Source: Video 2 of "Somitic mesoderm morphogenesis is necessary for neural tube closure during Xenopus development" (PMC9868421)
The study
The authors use targeted injections, live imaging and fixed samples of Xenopus laevis embryos to ask how the neural plate and the tissues attached to it, including the underlying somitic mesoderm, affect each other's shaping during neurulation.

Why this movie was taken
It tests one-sided disruption of the somitic mesoderm. A morpholino against Wee2, a cell cycle regulator that earlier work found to be needed for somitic mesoderm convergent extension, was targeted to the somitic mesoderm on the left side; the right side is the control. The view is dorsal, anterior at top, by confocal microscopy in a live neurula embryo. Grey is a fluorescent marker that outlines cells, probably membrane-GFP (the available caption is cut off there). Coloured dots and trailing lines are manual tracks of individual surface ectoderm cells at the neural plate/surface ectoderm boundary on each side; colours only tell tracks apart. There are 37 frames; no clock or scale bar is printed. The matching figure covers 1 h, but it is unsure that the movie spans exactly this.

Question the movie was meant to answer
How do the tracked boundary cells move over time on each side of the embryo?

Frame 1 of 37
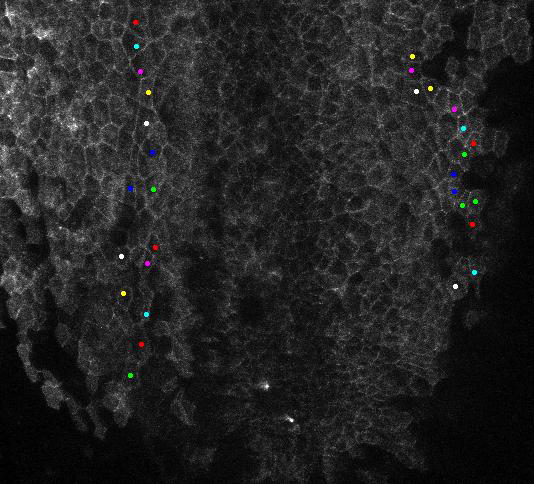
The neural plate of this Xenopus neurula is still broad and open, flanked by surface ectoderm whose innermost cells are tracked along both borders. The marker, probably membrane-GFP, outlines many small, tightly packed cells in the plate and larger polygonal cells in the left surface ectoderm. Unlabelled gaps, especially at the right and posterior edges, most likely reflect mosaic marker inheritance or tissue curving out of focus rather than missing cells.

In normal embryos, neural plate cells intercalate toward the midline and constrict apically, so the plate narrows, lengthens and folds while surface ectoderm follows inward. Beneath it, somitic mesoderm also converges and extends. Wee2 inhibits Cdk1 and so holds back mitosis; its loss probably lets mesodermal cells divide when they should be intercalating. The morpholino was targeted to the left somitic mesoderm, so a left-sided defect in the overlying boundary would suggest that the ectoderm depends mechanically on the tissue below.

The left boundary cells now form a nearly straight anteroposterior file, whereas the right ones follow a more staggered, outward-bowed line. This starting asymmetry could come from embryo tilt, cell choice or earlier effects of the knockdown. Without trails yet, only each side's later displacement toward the midline can test the idea.

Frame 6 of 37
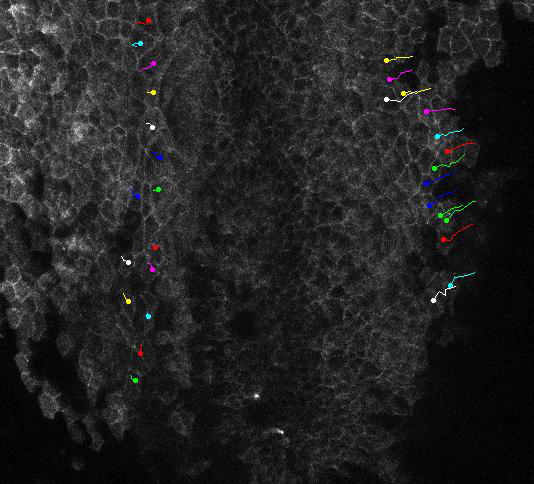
The neural plate is narrowing, and in this view nearly all the movement is on the control side. Its surface ectoderm advances toward the midline together, while morphant-side boundary cells gain on average about a fifth as much and some posterior ones almost nothing. The borders are roughly a tenth closer at mid-trunk. A left boundary held back by poorly converging somitic mesoderm would look like this, although neither the mesoderm nor cell division is visible here.

Much of this asymmetry comes from the viewpoint. The field appears to be a crop of the paper's Movie 1, re-centred so that the left ectoderm stays nearly still. In that uncropped recording, over the same 15 min, the left border moves inward about twice as far as the right. Two bright spots near the posterior midline shift toward the morphant side here, by about a third of the right-side movement. If they mark the tissue, right cells converge only about 1.3 times as far as left ones.

Posterior cells end up more tailward relative to anterior ones on both sides, lengthening each file by about 4–5%. This suggests anteroposterior extension accompanying convergence, probably coupled to the elongating plate and mesoderm.

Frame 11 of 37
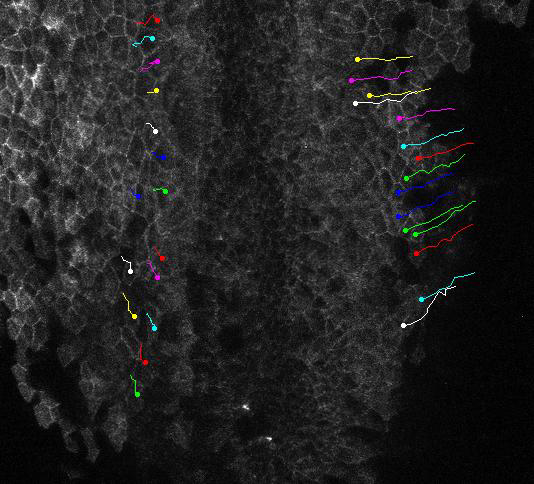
The neural plate keeps narrowing, in this view still mostly from the control side. Over this interval right boundary cells move about six times as far medially as left ones, at a roughly steady pace, and surface ectoderm lateral to them comes along, so plate and ectoderm behave as one attached sheet. The mid-trunk borders are now about a fifth closer than at the start.

The left boundary is not simply immobile. Its posterior cells move clearly tailward, about as much as most posterior right cells, while several anterior ones edge headward. The morphant side lengthens by about 8%, close to the control side's 11%, perhaps because plate and midline tissues elongate normally beneath or beside it.

The two posterior midline spots again shift toward the morphant side and tailward. Measured against them, both borders converge almost equally. In the uncropped recording the left border even moves inward nearly twice as far as the right. The view is therefore following the left ectoderm, and the sixfold difference cannot be read as a difference in convergence.

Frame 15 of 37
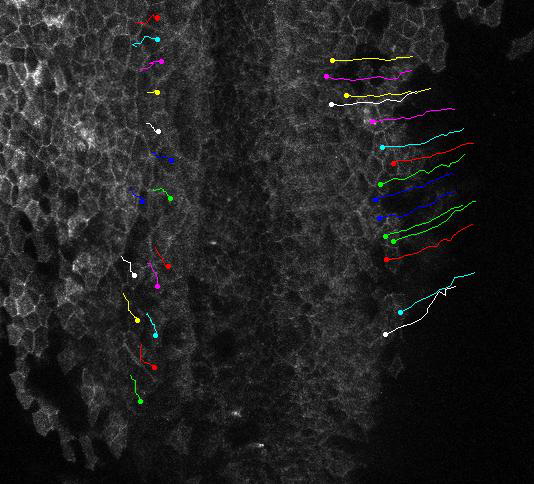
The neural plate keeps converging at a steady pace, with the control side still supplying most of the movement in this view. Right boundary cells advance about six times as far medially as left ones, in nearly unchanged order, and the ectoderm lateral to them moves inward nearly as far. They are therefore probably carried in a cohesive sheet rather than migrating individually. In other Xenopus embryos, surface ectoderm also moves passively, driven by neural plate shaping (PMC9340557). The mid-trunk borders are now about a third closer than at the start.

Axial stretching is not one-sided. Over comparable trunk lengths, both boundary files have lengthened by roughly 15–20%, as posterior cells slide tailward relative to anterior ones. If the knockdown works as intended, the left boundary may be stretched by attachment to the elongating plate even where somitic mesoderm converges poorly.

The midline spots again shift toward the morphant side, and convergence relative to them remains almost equal (right about 1.0–1.2 times left). The far-left ectoderm barely moves sideways, but only because the crop follows it: in the uncropped recording the left border moves inward slightly farther than the right. So far the tracks do not show a clear left-right difference in convergence toward the midline.

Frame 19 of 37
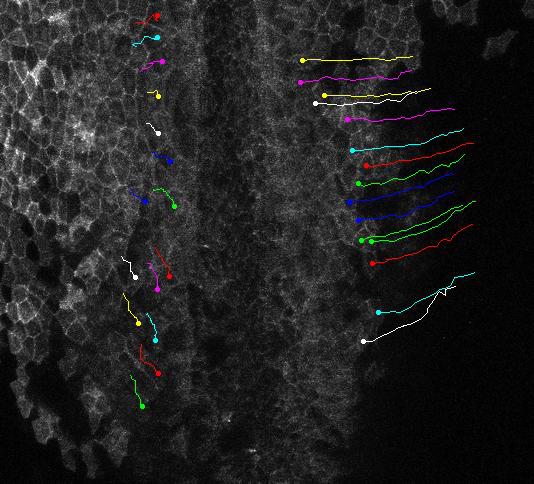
The plate narrows a little more slowly, and the morphant-side boundary has nearly stopped advancing medially in this view. Right boundary cells move steadily inward with their lateral ectoderm; left cells gain only about a twentieth as much, down from about a sixth. The borders are about two-fifths closer than at the start at mid-trunk, and nearly half closer anteriorly, so the open plate is becoming a wedge that is wider posteriorly.

The left slowdown is not purely a viewpoint effect. In the uncropped recording the left border now also advances less than the right, for the first time. Against the posterior midline spots, left convergence drops by about a third while the right holds its pace, making right cells roughly one and a half times as fast. Against the dim midline strip beside the tracked trunk, however, estimates run from near equality to almost twofold. A left boundary poorly supported by its somitic mesoderm, or resisted by it, could produce such a lag, but its size depends on which midline is used.

Right-side paths are flattening toward purely medial, and both files lengthen by only 2–3%, so axial stretching has slowed. Several left cells still slide tailward more than medially, probably carried by elongating tissue.

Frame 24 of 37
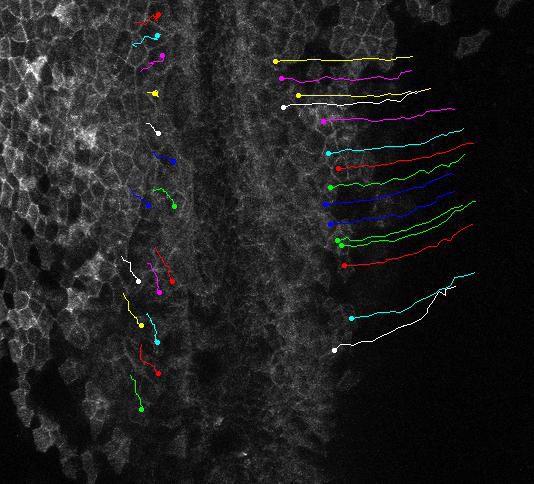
The morphant-side boundary has essentially stalled in this view while the control side keeps closing the plate. Right boundary cells advance at about their average pace since the start; left cells gain on average only about a twenty-fifth as much, with several not moving medially at all. The plate as a whole closes about a fifth slower than at its fastest. The borders are nearly half closer at mid-trunk, somewhat more anteriorly and less posteriorly.

Even the ectoderm far lateral on the control side moves inward, by about 85% of the boundary's distance, suggesting that the whole sheet is carried and slightly stretched. The dim midline strip narrows and shifts toward the morphant side; the uncropped recording shows it as a continuous neural groove.

Against the drifting posterior midline spots, right cells converge a little more than twice as far as left ones. Against the groove itself, at trunk level, the two borders approach at rates differing by 1.5-fold at most. A posterior left-sided lag is therefore plausible, but the trunk half-plate on the morphant side still narrows. Poorly converging somitic mesoderm may hold the left border, though a view that follows the left ectoderm would also make that border look anchored.

Both files lengthen only 1–3%, so convergence continues with little axial stretching of the boundaries.

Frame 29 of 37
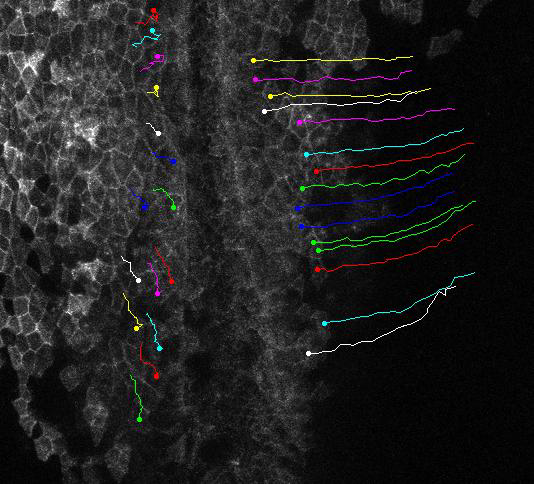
The morphant-side boundary has gone from stalled to slightly losing ground in this view, while the control side still closes the plate. Right boundary cells keep moving inward, about a tenth slower than their average so far, and their far-lateral ectoderm follows by about four-fifths as much. Left cells gain nothing medially on average, and the three most anterior slip outward by about a fifth of the right-side movement. The retreat is small, and slight roll or imperfect re-centring of the view could explain part of it; in the uncropped recording the left border still creeps inward.

The borders are now a little over half closer at mid-trunk, about three-fifths anteriorly and half posteriorly, so the wedge persists. The neural groove narrows and shifts further toward the morphant side. Against the posterior midline spots, of which only one is still clear, right cells converge roughly two to three and a half times as far as left ones. Against the groove the borders still approach at rates within about 1.4-fold. The left lag therefore appears to grow toward the tail, while the trunk half-plates narrow at similar rates.

The left file lengthens by about 3–4%, the right by about 1%: its anterior end edges headward and its last cells slide tailward. The morphant-side border can still stretch along the axis, probably carried by its neighbours.

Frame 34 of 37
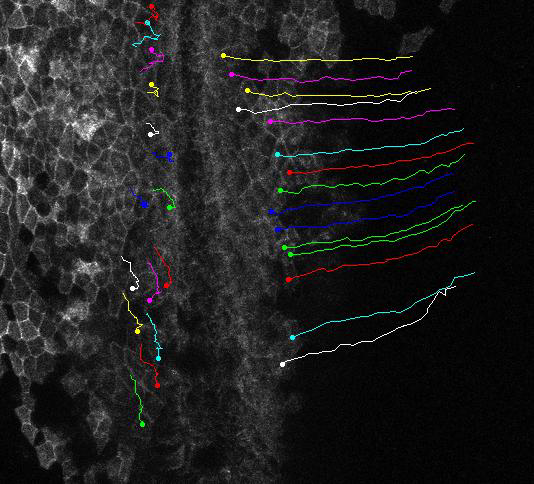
The control side keeps closing the plate while the morphant-side border slips outward along more of its length. Right boundary cells advance at about their average pace. Left cells move outward on average by about an eighth of the right-side distance. The retreat, first seen anteriorly, now includes mid-trunk cells, while the four most posterior ones hold or gain slightly. Most of the mid-trunk retreat comes in the last step, so tracking error or a small shift of the view may contribute. The far-left ectoderm also drifts outward, but less than half as far, so the ectoderm beside the border is being slightly compressed. The uncropped recording shows a small outward movement of the left border too.

Axial stretching resumes: anterior cells on both sides edge headward and posterior ones slide tailward, lengthening the right file by about 5% and the left by 2–4%. The borders are now just over three-fifths closer at mid-trunk.

The neural groove shifts further toward the morphant side, faster than the border retreats, so the left half-plate still narrows. Against the one posterior midline spot still clear, right cells converge roughly three times as far as left ones; against the groove, about 1.3–1.6 times. The left lag is therefore real in direction but uncertain in size. Pressure from the advancing control side, against poorly converging mesoderm, could push the left border outward.

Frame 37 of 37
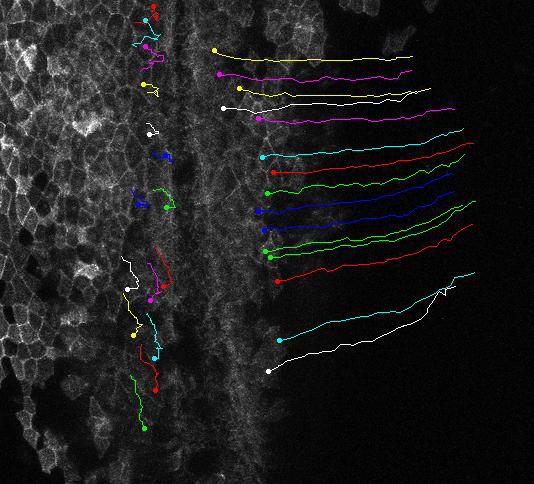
The movie ends with the plate still open and closing more slowly: the control-side boundary keeps converging while most of the morphant-side border retreats slightly. Right cells advance about a fifth slower than their overall average, left cells move outward by roughly a fifth of that distance, and the gap between the borders now shrinks at only about half its fastest rate. The far-left ectoderm moves outward about a third as far as the left border, so part of the retreat is probably local compression beside it, although small roll remains possible.

Over the whole movie, right cells have gone about twenty times as far medially as left ones in this view, but that figure largely reflects a field following the left ectoderm. In the uncropped recording the right border travels about 1.7 times as far as the left, and against the remaining posterior midline spot the ratio is also about 1.7. Against the neural groove it lies between 0.8 and 1.4.

The borders are about two-thirds closer at mid-trunk and seven-tenths anteriorly. The right file has lengthened by about 40%, the left by about 30% over a comparable trunk span. One-sided somitic mesoderm disruption is therefore associated with a modest medial lag, clearest posteriorly, and with little loss of axial stretching. That fits mechanical coupling between layers, though the mesoderm itself was never visible.

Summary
During *Xenopus* neurulation, the neural plate narrows, lengthens and folds, and the attached surface ectoderm follows inward, driven by neural plate shaping (PMC9340557), while somitic mesoderm converges beneath. Here the left somitic mesoderm was targeted with Wee2 morpholino, which probably permits division when cells should intercalate.

The movie matches the paper's Movie 1 frame for frame, as a crop shifted and slightly rotated to follow the left ectoderm. Movie 1 is stated to have 3 min intervals, so these 37 frames span about 108 min rather than 1 h. The open plate narrowed throughout, fastest in frames 6–15 and at about half that rate by the end. In this view nearly all the movement was on the control side: the left boundary nearly stalled by frames 19–24 and slipped slightly outward in frames 29–37. The borders ended about two-thirds closer at mid-trunk and seven-tenths closer anteriorly, with the plate still open.

Both boundaries also stretched along the axis, by about 40% on the right and 30% on the left over a comparable span. The neural groove shifted toward the morphant side of the view. Mesoderm and cell division were not visible.

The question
Right boundary cells moved medially along long, nearly parallel paths, keeping close to their starting order. Left cells made short medial gains, stalled, then mostly retreated a little, while posterior ones slid tailward. Net medial travel in this view was roughly twentyfold greater on the right (frames 1 and 37).

That twentyfold figure is not the size of the biological defect, because the field follows the left ectoderm. In the uncropped recording the right border travelled about 1.7 times as far as the left. Against the posterior midline spot the difference is also about 1.7-fold: near equality until frame 15, then the left rate falls by half while the right holds. Against the groove at trunk level it is only 0.8–1.4-fold. The tracks therefore support a modest left-sided lag, mainly posterior and in the later half, whose size depends on the midline chosen. Roll and foreshortening of the folding plate also remain possible contributors. A single embryo, without visible mesoderm or a control injection, cannot establish the cause.

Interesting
1. The left half-plate still narrows: the groove approaches the nearly stationary left border (frames 11–37), about as fast as the right border approaches the groove. Either the plate converges largely on its own, or projection hides a defect in depth. In zebrafish, neural plate cells lose coordinated convergence without mesoderm (PMC4022452), so some defect would be expected. Confidence is moderate. Labelling notochord and somites, with 3D registration to the midline, would test this.

2. Axial stretching persists on the morphant side. Far-left ectoderm stretches too, by roughly a third, its anterior cells moving headward and its posterior cells tailward in this view. Elongating axial tissues may stretch the whole sheet. Confidence is fairly high for the stretch, low for its cause; curvature could add to it. Blocking notochord extension, or tracking deep tissue simultaneously, would help.

3. The left border retreats late by more than twice as much as the ectoderm far lateral to it, suggesting local compression or tension imbalance. Confidence is low to moderate, as the retreat is small. Measuring cell strain and laser-cutting the border on each side would distinguish these, with Wee2 rescue testing specificity.

